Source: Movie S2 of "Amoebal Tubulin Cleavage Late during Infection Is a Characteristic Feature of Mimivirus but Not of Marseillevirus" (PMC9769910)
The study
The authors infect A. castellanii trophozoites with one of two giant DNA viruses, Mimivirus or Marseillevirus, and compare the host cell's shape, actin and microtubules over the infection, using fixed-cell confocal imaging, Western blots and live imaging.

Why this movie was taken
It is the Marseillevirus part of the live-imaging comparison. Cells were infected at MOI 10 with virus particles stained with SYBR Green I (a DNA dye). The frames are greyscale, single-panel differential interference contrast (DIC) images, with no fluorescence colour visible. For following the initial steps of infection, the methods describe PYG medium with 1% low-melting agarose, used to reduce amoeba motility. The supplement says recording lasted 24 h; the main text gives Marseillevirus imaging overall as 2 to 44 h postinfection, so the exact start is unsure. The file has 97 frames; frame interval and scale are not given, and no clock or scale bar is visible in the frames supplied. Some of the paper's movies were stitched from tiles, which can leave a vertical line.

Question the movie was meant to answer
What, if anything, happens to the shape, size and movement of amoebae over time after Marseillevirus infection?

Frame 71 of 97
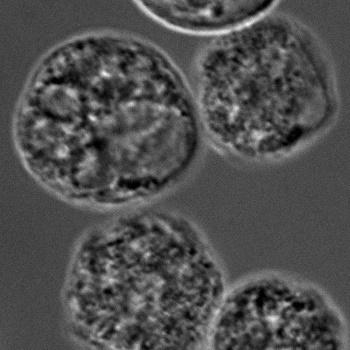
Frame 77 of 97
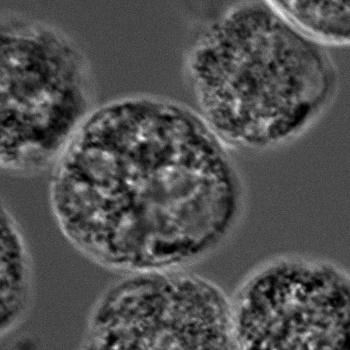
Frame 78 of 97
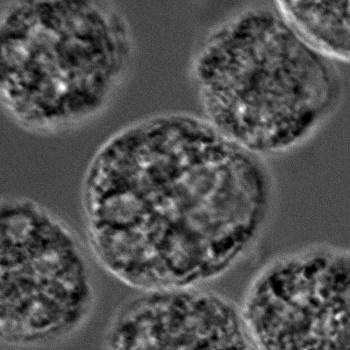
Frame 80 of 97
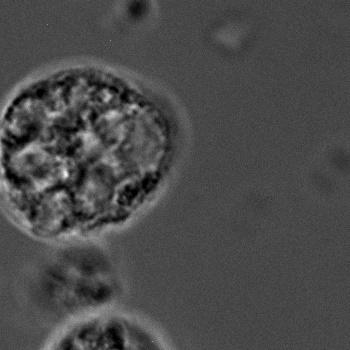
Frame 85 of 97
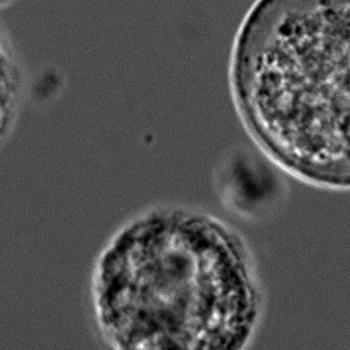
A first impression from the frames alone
A broad organelle-poor territory keeps its internal layout through whole-cell turning. Seen: a finely textured, granule-poor territory about half the cell's diameter lies against one flank, with a smooth round body opposite and a dark bar at its edge. These keep their spacing while the cell is displaced and turns around frame 78. Several smooth compartments look broader and more sharply separated in frames 80 to 83. Known: marseilleviruses build large cytoplasmic factories. Inference: a factory with surrounding vesicle compartments is possible, and its rigidity suggests a scaffold or gelled cytoplasm rather than a cycling vacuole. An enlarged nucleus, a static vacuole or a focal change could look similar, and the territory does not clearly grow.

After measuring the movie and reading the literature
One infected amoeba's insides turn together
In one rounded amoeba infected with Marseillevirus, a broad smooth patch keeps its place inside the cell while the cell turns, but the rest of that cell keeps its pattern about as well, so the fixed layout gives no evidence that the patch is specially stiff; whether it is a virus factory was not tested.

The tests that would settle this are missing. There is no DNA, capsid or nuclear-envelope label in these frames, no mock-infected movie and no frame interval. What follows rests on one cell in one movie.

Marseillevirus builds large factories in the amoeba's cytoplasm, and infected cells round up. The first reader saw a rounded cell whose broad smooth territory kept its place as the cell turned, and suggested a stiff factory.

The territory is real: in 13 of 13 aligned frames its texture is 0.56-0.78 of that in the rest of the cell, and it is a little under half the cell wide. The layout is kept. Matched to frame 75 after correcting shift and rotation, 11 of 12 frames exceed chance; frame 84 does not, though each consecutive step matches at 0.53 or more. The cell swings back and forth rather than turning only at frame 78. The cell after the break at frame 80 is the same one (0.64 against 0.25), but it cannot be followed beyond 84. The broader compartments after 80 cannot be told from a focus change, and no growth was measurable.

The step from kept layout to stiff factory is not supported. The territory's pattern persists less well than the rest in 8 of 12 frames, equally in 2 and better in 2. That comparison is biased, because faint texture correlates poorly, so stiffness is not excluded either. One neighbour is about as constant (four of five steps at 0.90 or more), whereas others are patchy: the crescent-bearing cell ranges from 0.32 to 0.91, and the bright-rimmed cell drops from above 0.8 to 0.32. An early pair, frames 22-23, reaches 0.89. I therefore do not claim that late cells generally stop moving inside; short frame intervals could also give high matches.

A factory is the likeliest identity, at about even odds, by inference. The paper's 12 h panel in Fig. 3A appears to show this cell, with the zone unlabelled. A stained 12 h cell in Fig. S2B has a large lobed factory of similar size by eye, and Tokyovirus forms large factories beside virion-filled vacuoles. Vacuoles or nucleus remain possible; a related time-lapse study notes that viral structures resemble the nucleus.

In other movies, persistence was clear in 4 of 11 later steps of S1 and 1 of 6 of S5, so it is not shown to repeat.

I saw no description of internal layout in the parts of the source paper I read. Figs 2 and 4-7 and supplementary Figs S1 and S3-S5 were not opened as images. What is new is small: one cell's internal pattern measured through turning, with cause unknown.

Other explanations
1. Static vacuoles or virus-filled vesicles: about 25%. For: rounded bordered subregions in f79-84; late vesicle release in the text. Against: texture above empty medium, but cytoplasm above or below could supply that.
2. Nucleus, wholly or in part: about 15%. For: size and smoothness; in related viruses the nucleus persists beside the factory. Against: no single round outline or nucleolus seen.
3. Focus or section effect, or unidentified, for the zone: about 10%. For: f74, f79 and f84 look different and fit worse. Against: the zone recurs in f71-78. Focus is the likely reason for the changed look after f80, inferred.
4. Stiff scaffold or gelled factory (first reader): not supported and not excluded; it predicts better persistence inside, found in 2 of 12 frames, on a biased test.
5. Arrested or dying cell: not excluded; no viability marker. Can coexist with any of the above.
6. Short frame intervals in this stretch: would give high matches with no arrest at all; interval unknown, not excluded.
7. Duplicated frames: against, position and rotation change between frames.

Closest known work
Nearest for the zone: PMC9769910 (source, opened in part): same cell apparently pictured, large diffuse factories by DAPI. Nearest outside: PMC5158117 (Tokyovirus, passages opened): large factory in A. castellanii by electron microscopy and DAPI with phase contrast at 8 h, virions in vacuoles; fixed cells, no tracking. Nearest in method: PMC10100661 (passages opened): phase-contrast time-lapse of giant-virus-infected A. castellanii, following nucleus and vacuoles, including kyotovirus (a marseillevirus, from my own knowledge), and noting that viral structures can look like the host nucleus; no layout measurement in the passages read. Also passages opened: PMC8208085 (factory as a diffuse area near the nucleus, large at 4 h), PMC5413956 (DAPI foci gather into a mature factory; nucleus recovers), PMC9457554 (factories by FISH). Only abstract openings seen: PMC8552732, PMC6988830, PMC1828621. Left as new: only the measured persistence of one cell's internal pattern through turning; the zone itself is an expected late appearance. My search was of open PMC papers, titles and abstracts.

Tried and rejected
Wide-search matching gave wrong fits; replaced by interior-only matching with wrong-angle controls. The first chain in a check lost the cell at f77-79 (0.27-0.30, chance) because its window was too small; wide enough in a check. Segmentation counts the halo and was used only for positions. Growth by thresholding is noisy. Linking f71-84 to f85-97 failed. Early against late comparison is not a valid control: cell identity and focus are not assured, and f22-23 reached 0.89 early. Inside-outside comparison is biased by texture strength and by the alignment; an unbiased version matched for contrast was not run. Cross-movie check is mostly inconclusive. In my first draft I said persistence belonged to late rounded cells generally and that the crescent-bearing neighbour lacked a smooth zone; both withdrawn: matches are patchy, and that neighbour has a smooth crescent and a dark bar itself.

